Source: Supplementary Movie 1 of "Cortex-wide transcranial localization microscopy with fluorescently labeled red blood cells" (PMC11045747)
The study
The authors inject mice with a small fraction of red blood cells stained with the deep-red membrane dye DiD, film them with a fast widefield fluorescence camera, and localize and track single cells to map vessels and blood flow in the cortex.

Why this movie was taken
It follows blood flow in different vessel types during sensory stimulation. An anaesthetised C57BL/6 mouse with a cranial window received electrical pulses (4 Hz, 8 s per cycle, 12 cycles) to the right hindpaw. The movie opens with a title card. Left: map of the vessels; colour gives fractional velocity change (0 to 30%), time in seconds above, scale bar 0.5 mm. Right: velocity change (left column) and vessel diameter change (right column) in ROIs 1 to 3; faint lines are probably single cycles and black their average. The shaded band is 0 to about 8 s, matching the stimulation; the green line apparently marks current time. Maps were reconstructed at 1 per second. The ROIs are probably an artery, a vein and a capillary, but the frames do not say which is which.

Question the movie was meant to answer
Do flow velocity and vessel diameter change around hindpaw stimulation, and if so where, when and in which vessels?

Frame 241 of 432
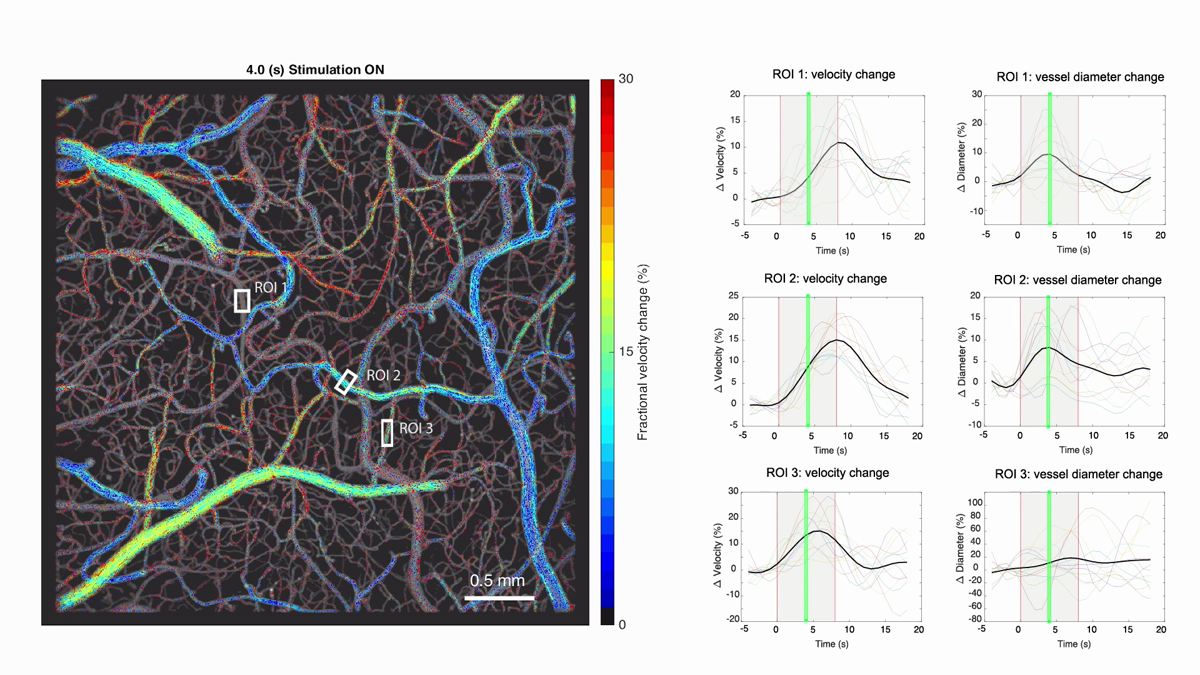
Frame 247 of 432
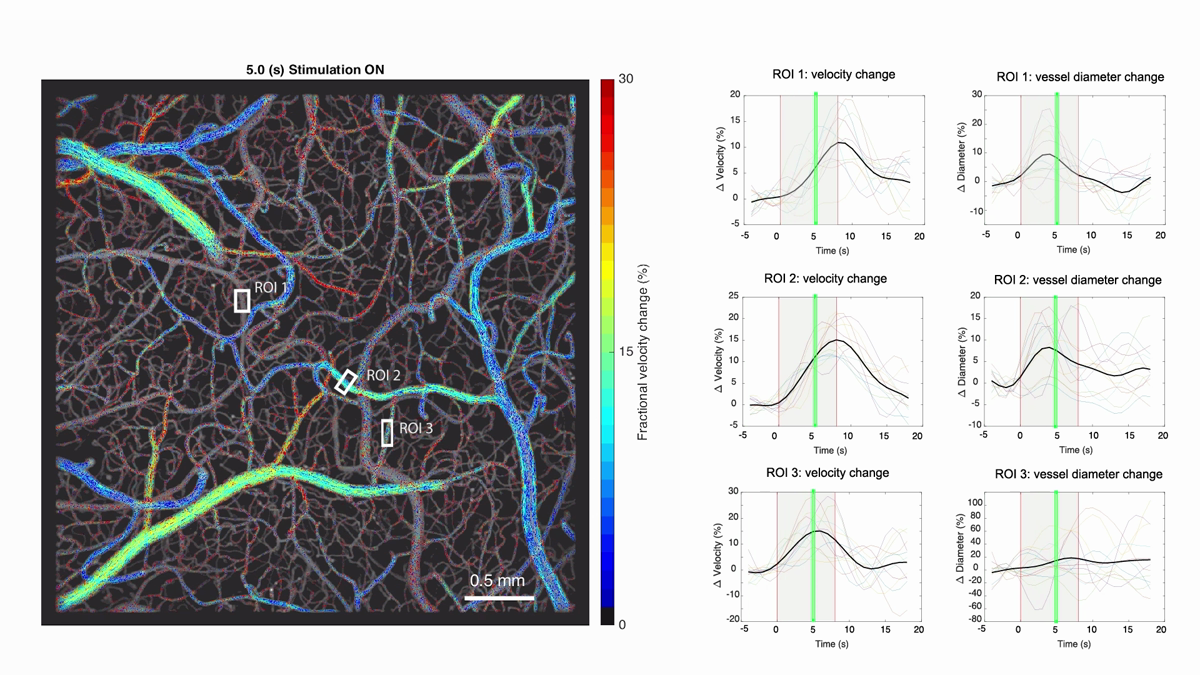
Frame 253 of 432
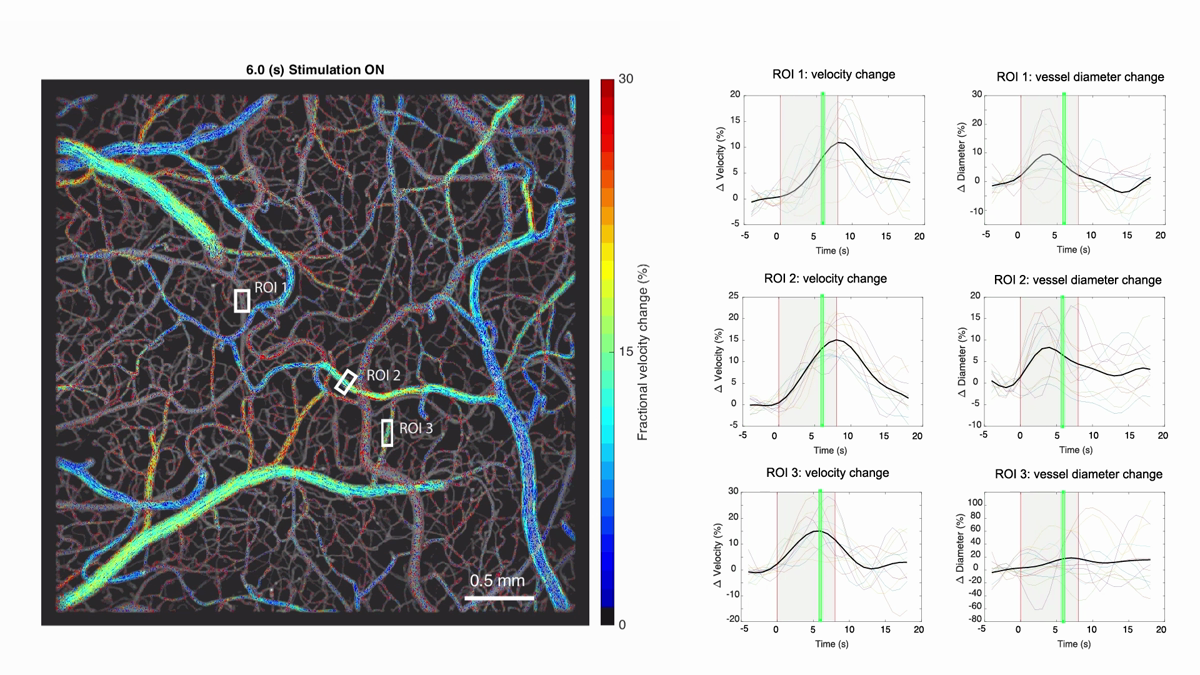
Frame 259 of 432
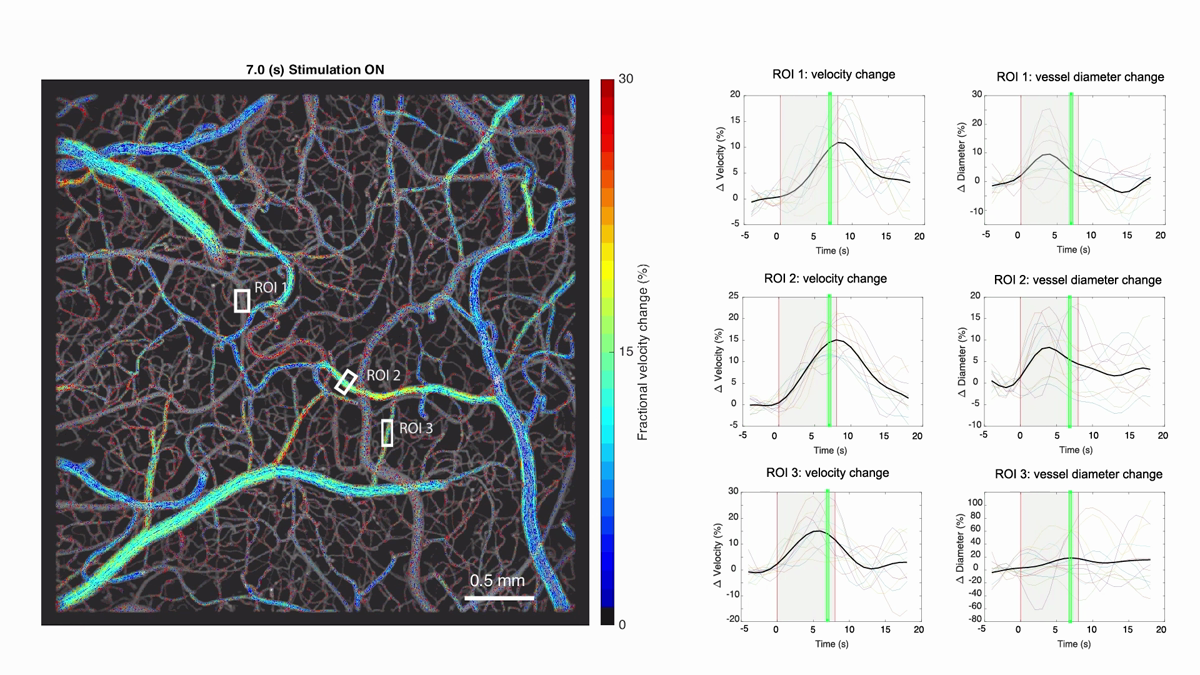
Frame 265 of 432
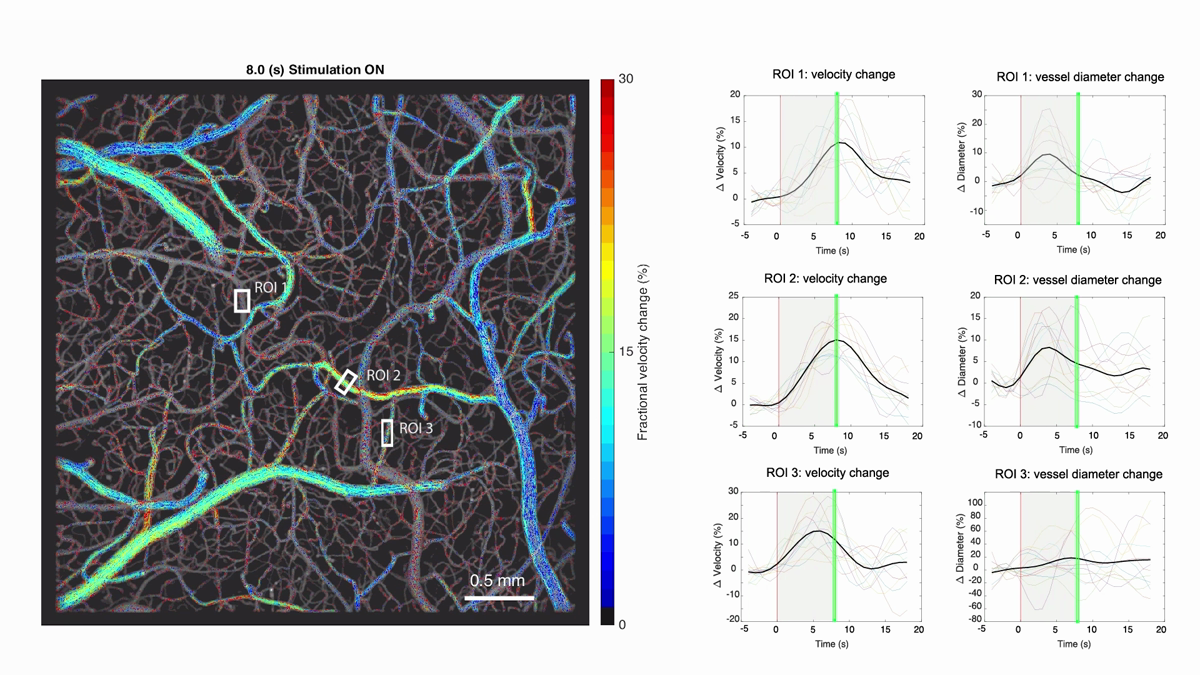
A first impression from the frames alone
A late group of vessels accelerates mainly after the pulses end. At 3-6 s, with the lower trunk near its fastest, the hooked vessel and the short vessel beside it stay only a few per cent above baseline. They read higher at 9-11 s and are still raised, with patches above 10%, at 13-15 s, when the trunk has fallen to a similar or lower value. The marginal vessel is also conspicuous at 9 s and still raised at 13-15 s. The notes describe only early vessels and a group peaking at 8-9 s. Possible causes (inference) are pial arteries speeding up as they renarrow, delayed redistribution to surrounding cortex, a slow systemic pressure or CO2 change, or vasomotion. Readings are by eye from a coarse scale.

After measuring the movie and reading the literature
Late-speeding vessels fit the paper's slower arteries
Three small vessels at the edge of the view do reach their fastest blood flow later than the big vessel beside them, but so do central arteries in the same mouse, and the paper's own timing map and artery-versus-vein figures already show it.

When a paw is stimulated, cortical arteries widen, more blood enters and draining veins speed up. The first reader saw a hooked, a short and a marginal vessel that seemed to accelerate mainly after the pulses ended, and asked whether they form a separate group.

Some tests cannot be run: the movie gives one mouse and cycle-averaged maps, with no sham trials and no diameters in these vessels. The other movie does not help, because its arteries sit at the display floor.

The timing difference is real in these maps. In 5 of 5 named segments speed is higher at 9-11 s than at 3-6 s (+2.1 to +10.5 points), while the lower trunk falls (-2.9) and its branch falls more (-8.3). A check changed one detail. The single 8-s map steps upward in 13 of 15 segments, so peaks there are unreliable. Dropping it, the five peak at 9-11 s, and the contrast survives excluding both 8 and 9 s. Peaking just after the pulses is therefore supported, although the hook has already begun to rise during stimulation.

A separate group is not supported. Three of three central segments, the loop near ROI 1 and two parts of the ROI 2 vessel, are late too, peaking at 9-10 s. At 13-15 s only 3 of 5 edge segments stay above the trunk, by 0.8 to 2.6 points; the hook does not.

Vessel type is the best explanation, at about 65%. The paper labels the trunk's branch a vein and the loop an artery, and reports artery velocity peaking at 7.20 s and artery diameter at 3.95 s. Its veins peak at 4-5 s and its arteries range to 11 s. Evidence against a simple artery/vein rule also exists: the right trunk shows no late shift, a venous side branch has an 8-s peak, some arteries peak early, and in other mice larger veins can peak late. No flow-direction map exists for this mouse, so calling the edge vessels arteries is inference. So is the mechanism, speed still rising as the vessel renarrows.

The paper already plots the finding. Its time-to-peak map, rotated 180 degrees, shows hook, diagonal and short vessels red, the margin vessel orange to red and the trunk cyan. Its response to reviewers states that velocity peaks later in arteries than in veins and capillaries. The papers opened on vascular timing and upstream dilation do not come closer. What remains is a small, slower decay in three edge segments of one mouse, cause unknown.

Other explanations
1) Delayed spread or redistribution to surrounding cortex (about 15%): for, low amplitude in the hook and slower decay in 3 of 5 edge segments; against, 3 of 3 central segments are also late. No calcium map exists for this mouse.
2) Systemic pressure/CO2 drift or vasomotion (about 10%): for, all segments stay slightly above baseline late, and the 8-s map steps up in 13 of 15 segments together; against, trunk and late vessels move in opposite directions between 3-6 and 10-12 s. No physiological or sham traces.
3) Display artefact (about 5%): hidden negatives, compression and an anomalous 8-s map. Against, the contrast survives two saturation cut-offs and dropping 8-9 s, and the authors' map agrees. Other or mixed causes about 5%.

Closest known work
PMC11045747 (opened), nearest: same mouse and field; plots the timing of these vessels and artery/vein statistics. Left over: only the slower decay of 3 of 5 edge segments at 13-15 s, which it does not discuss.
PMC8270975 (passages opened): vascular response onset varies between arbors in mouse barrel cortex, and responses are slower under anaesthesia; no map of pial artery against vein velocity.
PMC7481125 (passages opened): dilation travels upstream in pial arteries at about 1.15 mm/s; diameter, not velocity.
PMC9039668 (passages opened): velocity in penetrating arterioles, higher at the activated centre than the edge; no late-peaking group in the passages read.

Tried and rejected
First decoder (nearest RGB, saturation cut 0.5) dropped up to 40% of trunk pixels at 5-6 s and blunted its peak; replaced by hue decoding. The time-to-peak map from it was too noisy. Raw 8-s peaks were rejected after finding that map steps up in 13 of 15 segments; this removed my earlier argument that the vessels peak while stimulation is still on. My label 'right vein' was a guess and is dropped. My earlier statement that only the short vessel stays above the trunk was wrong: 3 of 5 do. Movie 2 arterial traces were at the floor. Searches found nothing closer.

